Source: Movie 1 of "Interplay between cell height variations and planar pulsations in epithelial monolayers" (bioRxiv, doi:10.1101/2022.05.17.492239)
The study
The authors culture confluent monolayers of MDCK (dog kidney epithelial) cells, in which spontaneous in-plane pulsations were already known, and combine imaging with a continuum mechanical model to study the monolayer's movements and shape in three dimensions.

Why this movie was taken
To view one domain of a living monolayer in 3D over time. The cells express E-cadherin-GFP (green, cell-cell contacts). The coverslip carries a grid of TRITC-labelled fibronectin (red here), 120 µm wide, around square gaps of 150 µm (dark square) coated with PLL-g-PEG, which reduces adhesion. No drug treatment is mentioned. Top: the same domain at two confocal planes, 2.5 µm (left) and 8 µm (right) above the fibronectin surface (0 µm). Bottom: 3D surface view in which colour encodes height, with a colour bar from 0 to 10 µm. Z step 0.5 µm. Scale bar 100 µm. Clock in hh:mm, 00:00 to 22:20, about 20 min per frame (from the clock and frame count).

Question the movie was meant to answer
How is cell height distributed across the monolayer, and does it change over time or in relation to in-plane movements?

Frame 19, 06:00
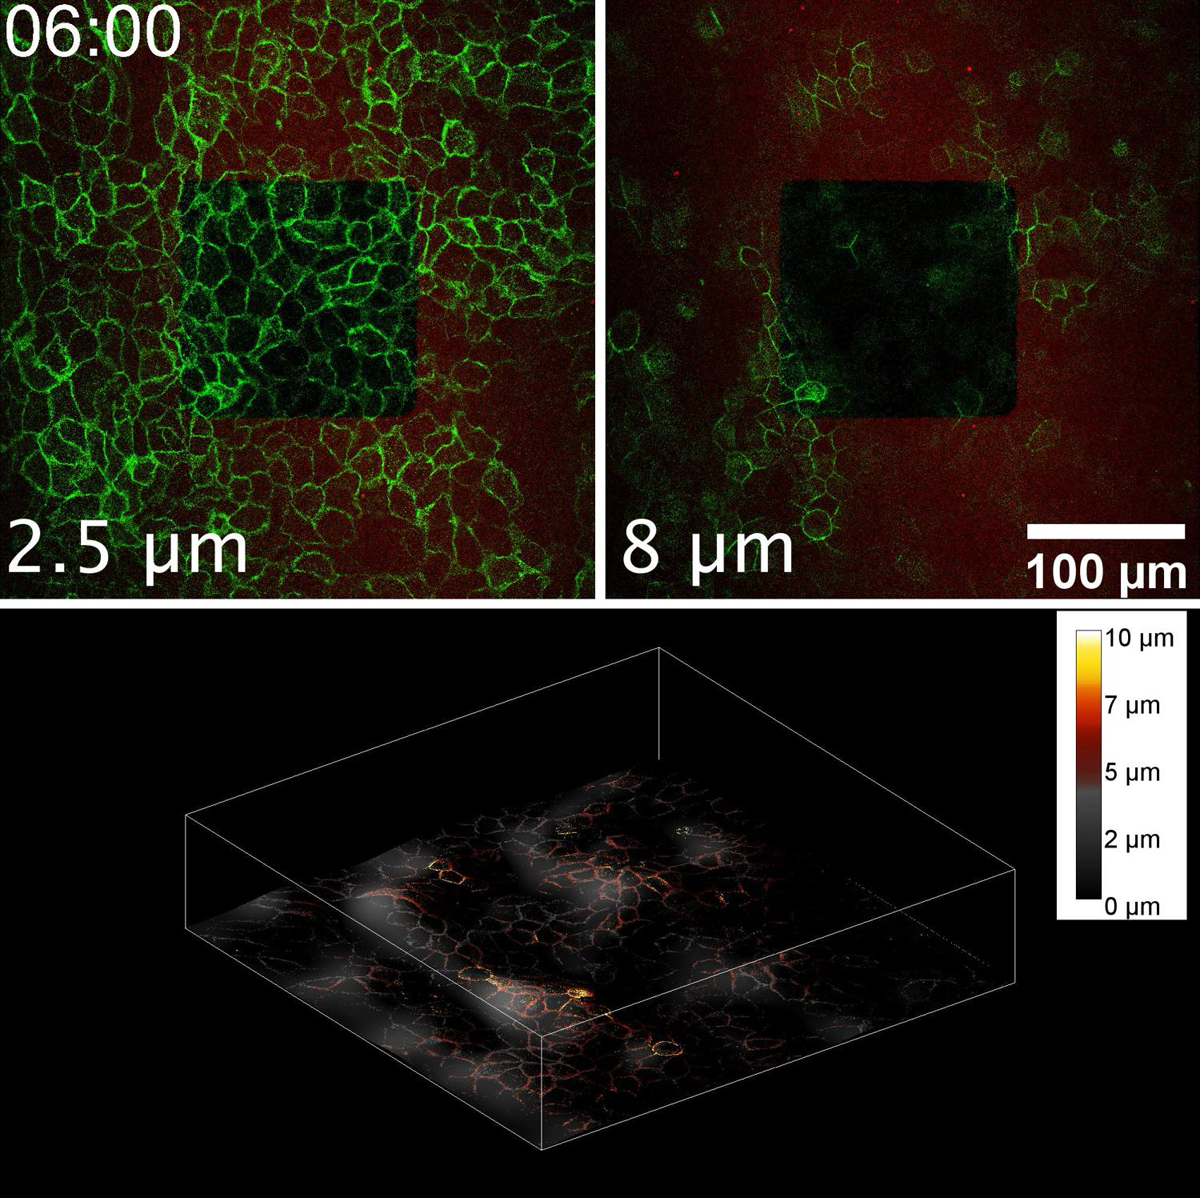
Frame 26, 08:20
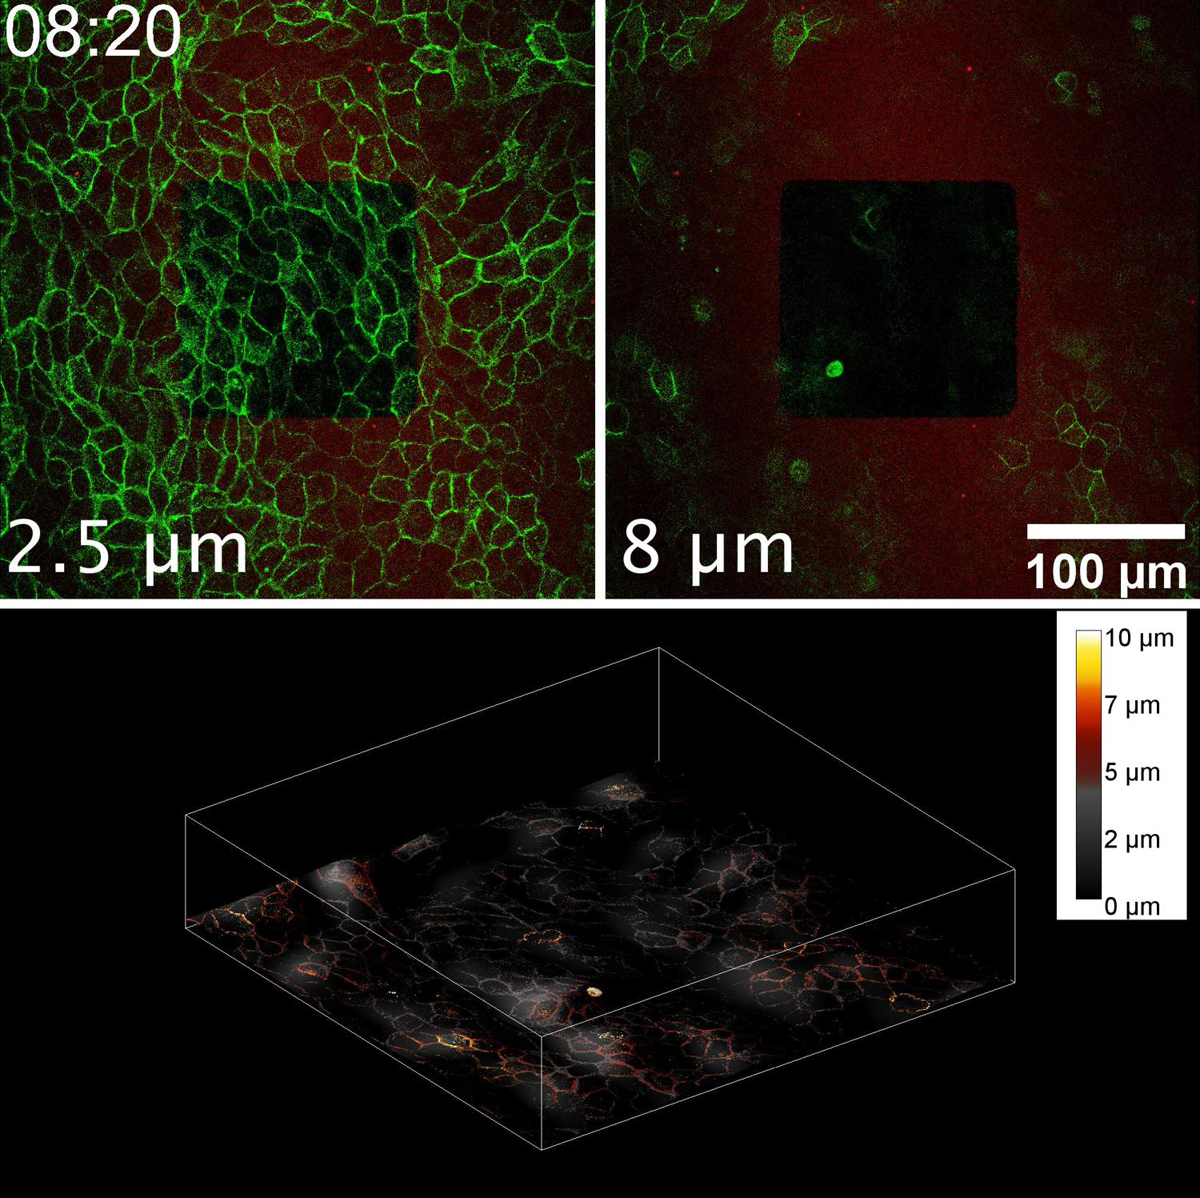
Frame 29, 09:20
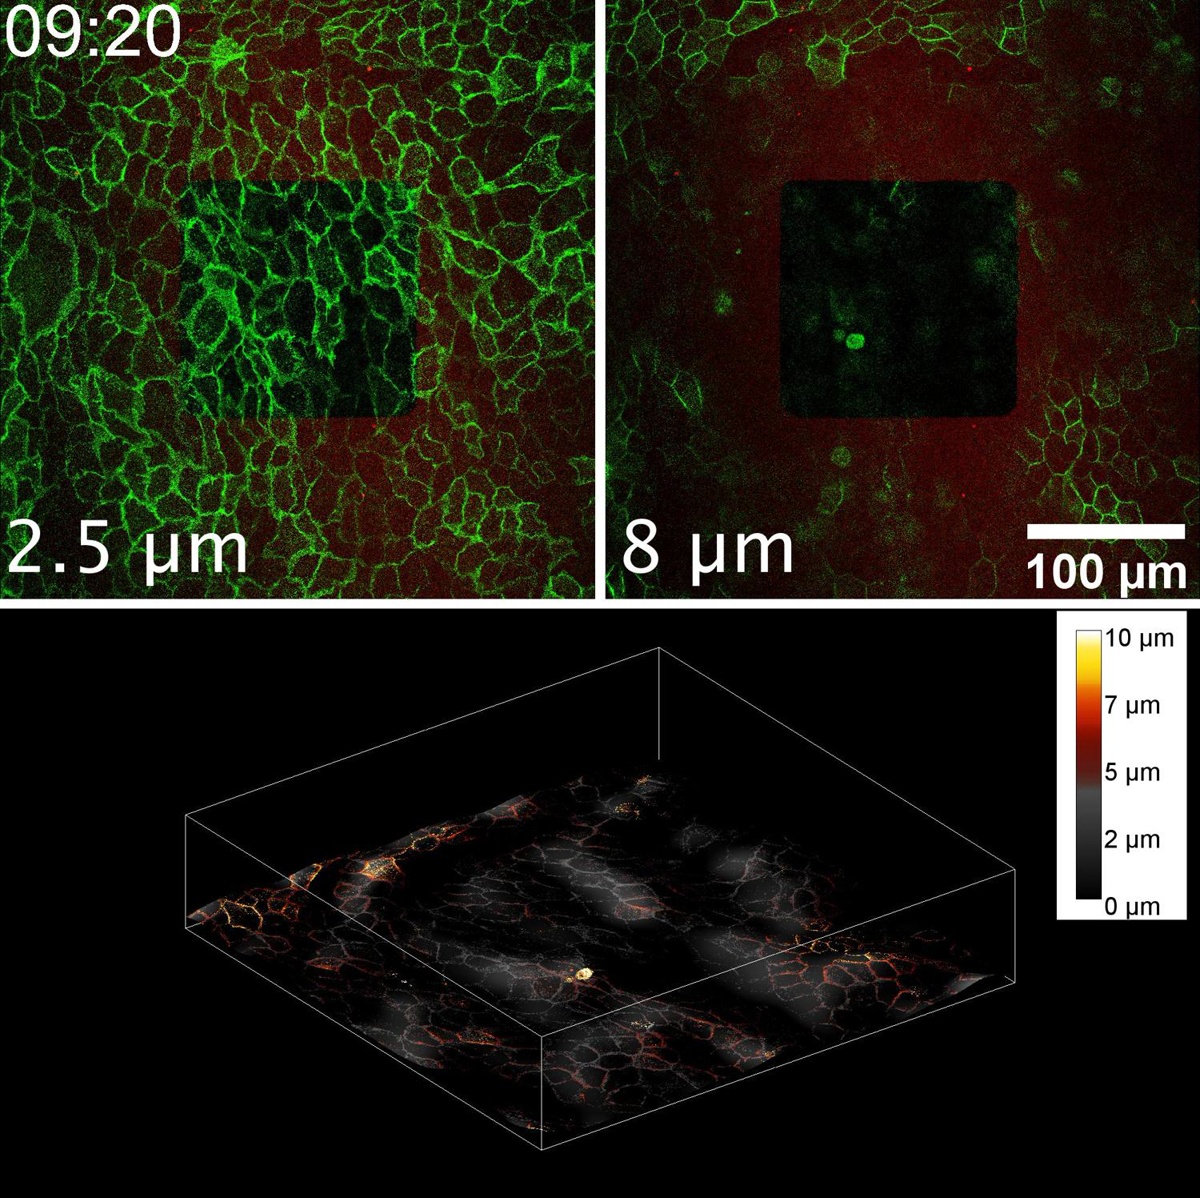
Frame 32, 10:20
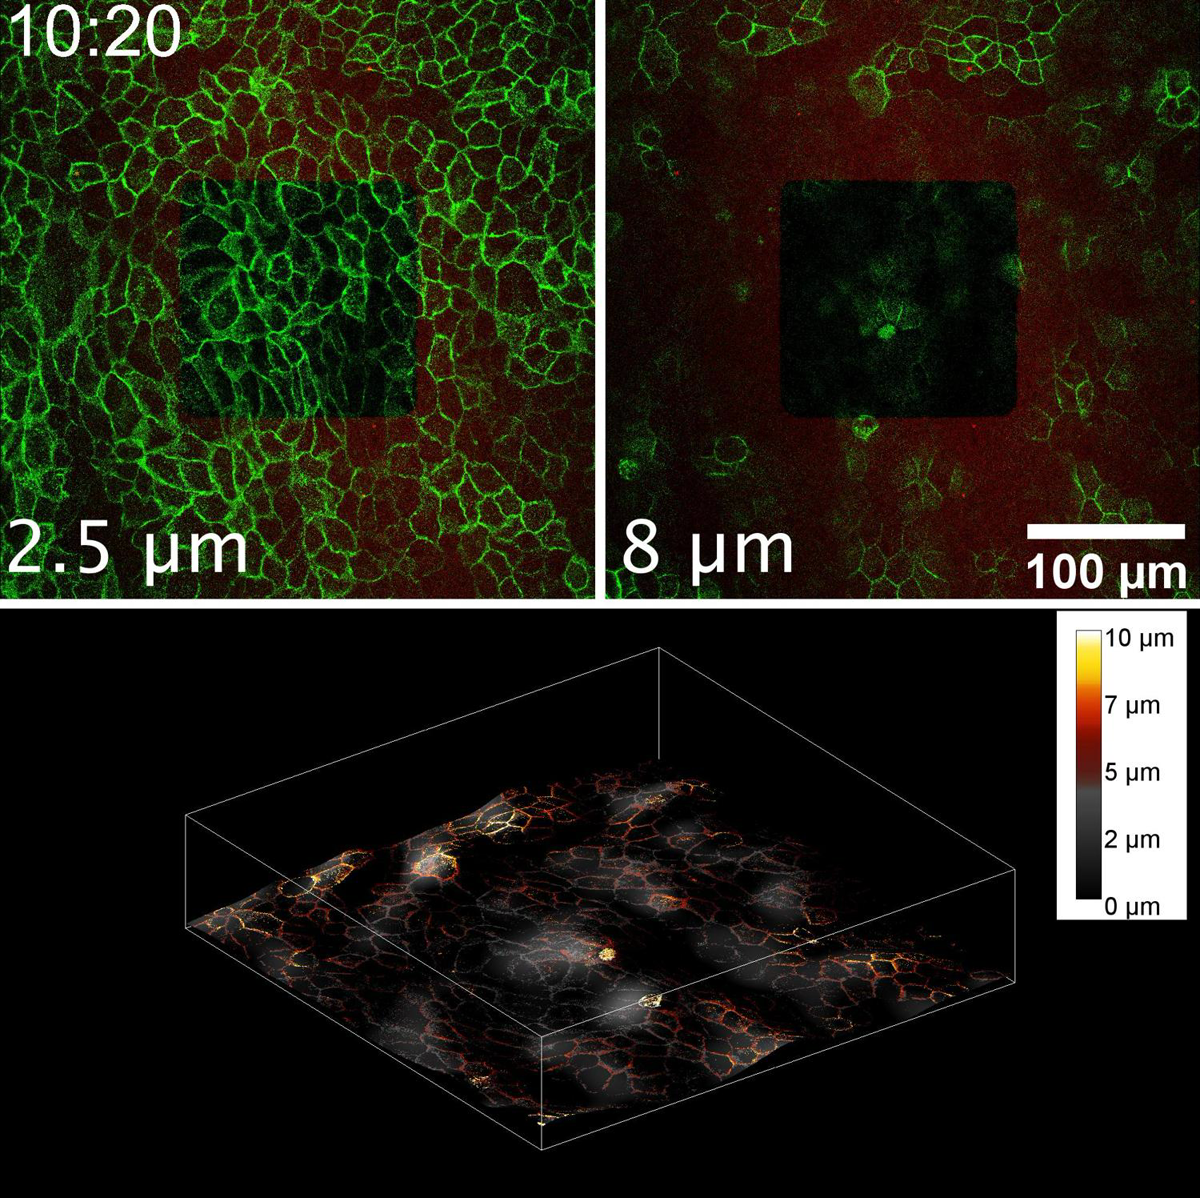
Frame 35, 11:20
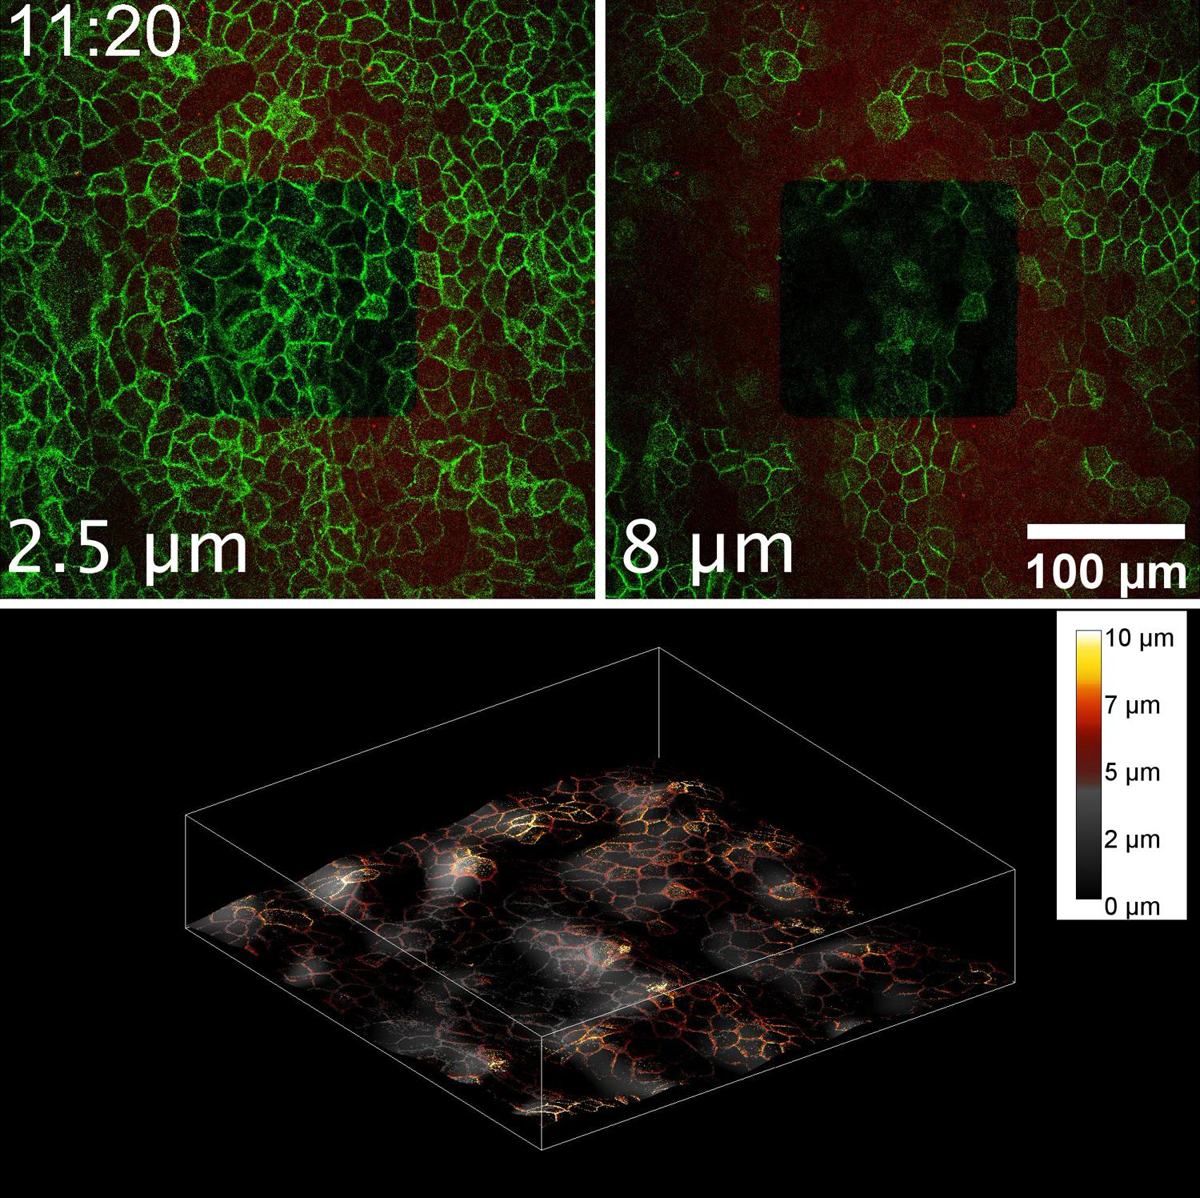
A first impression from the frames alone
A long-lived mound follows the first extrusion site and outlasts the extruded body. Seen: in the surface view a smooth grey mound lies beside the E-cadherin-dense cell at 06:00-07:20. One stays next to the extruded body as the tissue carries it into the square (08:00-10:40). It then holds nearly the same place until about 19:40, with streaks running up its flanks, although the body broke up around 11:20. It fades by 20:20-21:00, as a second peak rises and falls at the lower left corner. Around 15:00 few clear contacts reach 8 µm on the left of the interior, while the 2.5 µm plane there is crowded and jagged. This differs from the tall mosaics, whose crisp apical contacts turn over in a few hours. Inference: an extrusion may leave a lasting pucker or contractile focus, with dense lateral E-cadherin and neighbours still drawn inward. The notes treat extrusion as brief and this area as simply low. Continuity of one mound is judged by eye at alternate frames and could be two features.

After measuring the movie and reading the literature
Raised patch near an extruded cell probably ordinary
A bump that seems to follow an expelled cell through a kidney-cell sheet was already beside that cell hours before it left; it is mostly the lit side of a tall patch of cells, and it lasts because bumps across the sheet last once the sheet slows, so there is no good evidence that the expulsion made it.

First, what could not be tested or went against me. There is one event, no second movie and no z-stack. The cells that become the late tall patch did not contract clearly more than the rest of the sheet (15th percentile at 16 µm radius, about median at 29 µm). So I do not claim a locally contracted patch.

The reader saw a grey mound beside a dense cell that is extruded at the lower left of the square, then travelling with its body and outlasting it. That is visible, with a dip at f29, a strong phase at f32-60 and a fade at f62-63 that partly reverses.

The meaning given to it is not supported. The grey glow is a lit slope: it matches the left-facing slope of the 8 µm signal in 10 of 10 frames (r 0.52-0.79; all 20 mirrored nulls at or below 0.34). At the mound itself this holds in 5 of 6 frames. The crest is therefore the crisp mosaic to its right, which the reader treated as a contrast. Figure 2d of the paper plots this height as the contraction phase, low over the left of the square and high in the middle.

The order is also wrong for an after-effect. The dense cell traces back to 02:40 with raised relief beside it from about 03:00, and is isolated above the sheet only near 07:40-08:00.

Long life is not special. None of 24 peaks that start before f25 lasts 30 frames, but 8 of 24 that start at f25-38 do, this one included, as tissue speed falls about five-fold. That slowing causes this is inferred; the paper reports jamming after about 10 h.

Nor was tissue drawn in. Round the body it held or gained area (1.07-1.21) while the sheet shrank to 0.72-0.75. Of 12 other bright objects, 1 keeps high relief.

For the reader's idea: the late cells were within 34 µm of the extrusion, so its own refutation test is not met; relief there stays high for 6 h; and cells point towards the body in 5 of 5 frames f28-32. Brief neighbour orientation is expected from known MDCK extrusion (PMC7810754). A one- or two-cell pucker is below the tracking resolution.

Conclusion: probably a tall patch already plotted in the paper, with one extrusion riding on it (65%). A lasting extrusion-made focus: about 15%.

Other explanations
1. Extrusion leaves a lasting pucker or contractile focus. For: 1 event of co-travel; late cells were within 2-3 cells of it; radial order at the 93rd-99th percentile in 5 of 5 frames f28-32, still 84th-90th at f46-52 after 56th at f40. Against: mound came first; the material round the body spread or held its area while the field shrank (f25-36: 1.21 at 16 µm radius, 1.07 at 29 µm, field 0.72-0.75, 94th-100th percentile); only 1 of the other 12 bright objects keeps high relief. PIV windows are 51 µm, so a one- or two-cell pucker is untested. 0.15.
2. Rendering alone. For: glow displaced from the signal; surface relief also rises with contact density (inferred from Methods and images). Against: cells reach 8 µm beside it. 0.1 as the whole story.
3. Shallow fluid dome over the non-adhesive square. For: arc-like streaks at 2.5 µm, f42-44. Against: the 2.5 µm plane is full of cells with no empty lumen. Needs z-sections. 0.1.

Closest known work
Source preprint (opened): same domain and same height rise, as contraction phase; no extrusion link. PMC7810754 (opened in part): MDCK apoptotic extrusion; neighbours send basal lamellipodia and form actomyosin cables, with basal sealing about 30 min after laser injury. Same: neighbours orient towards the site. Differs: minutes, no hours-long mound in the passages read. PMC10112887 (opened in part): 3D phase-field model tying extrusion to local stress, with cell area falling beforehand; same order of events, simulation only. PMC11378474 (opening of abstract only): crowding leads to jamming or live extrusion. Seven searches found no paper on a mound outlasting an extrusion; several returned mostly irrelevant hits, so this is weak. Left as new: only the unproven co-travel of one extrusion and one mound.

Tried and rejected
Zero-lag relief/E-cadherin correlation (0.09) replaced by lag and slope tests with nulls. Local contraction of the mosaic material: not shown, against my first reading. Lasting inward pull at the body: opposite sign at 16-60 µm windows tested by radius, though at the largest (38 µm radius) only the 88th percentile. Radial order: modest, frames not independent. Bright-object survey: small, mixed objects. Tracks bridge gaps of up to 3 frames, so lifetimes are upper estimates. Duplicate or spliced frames: no sign. A check failed.

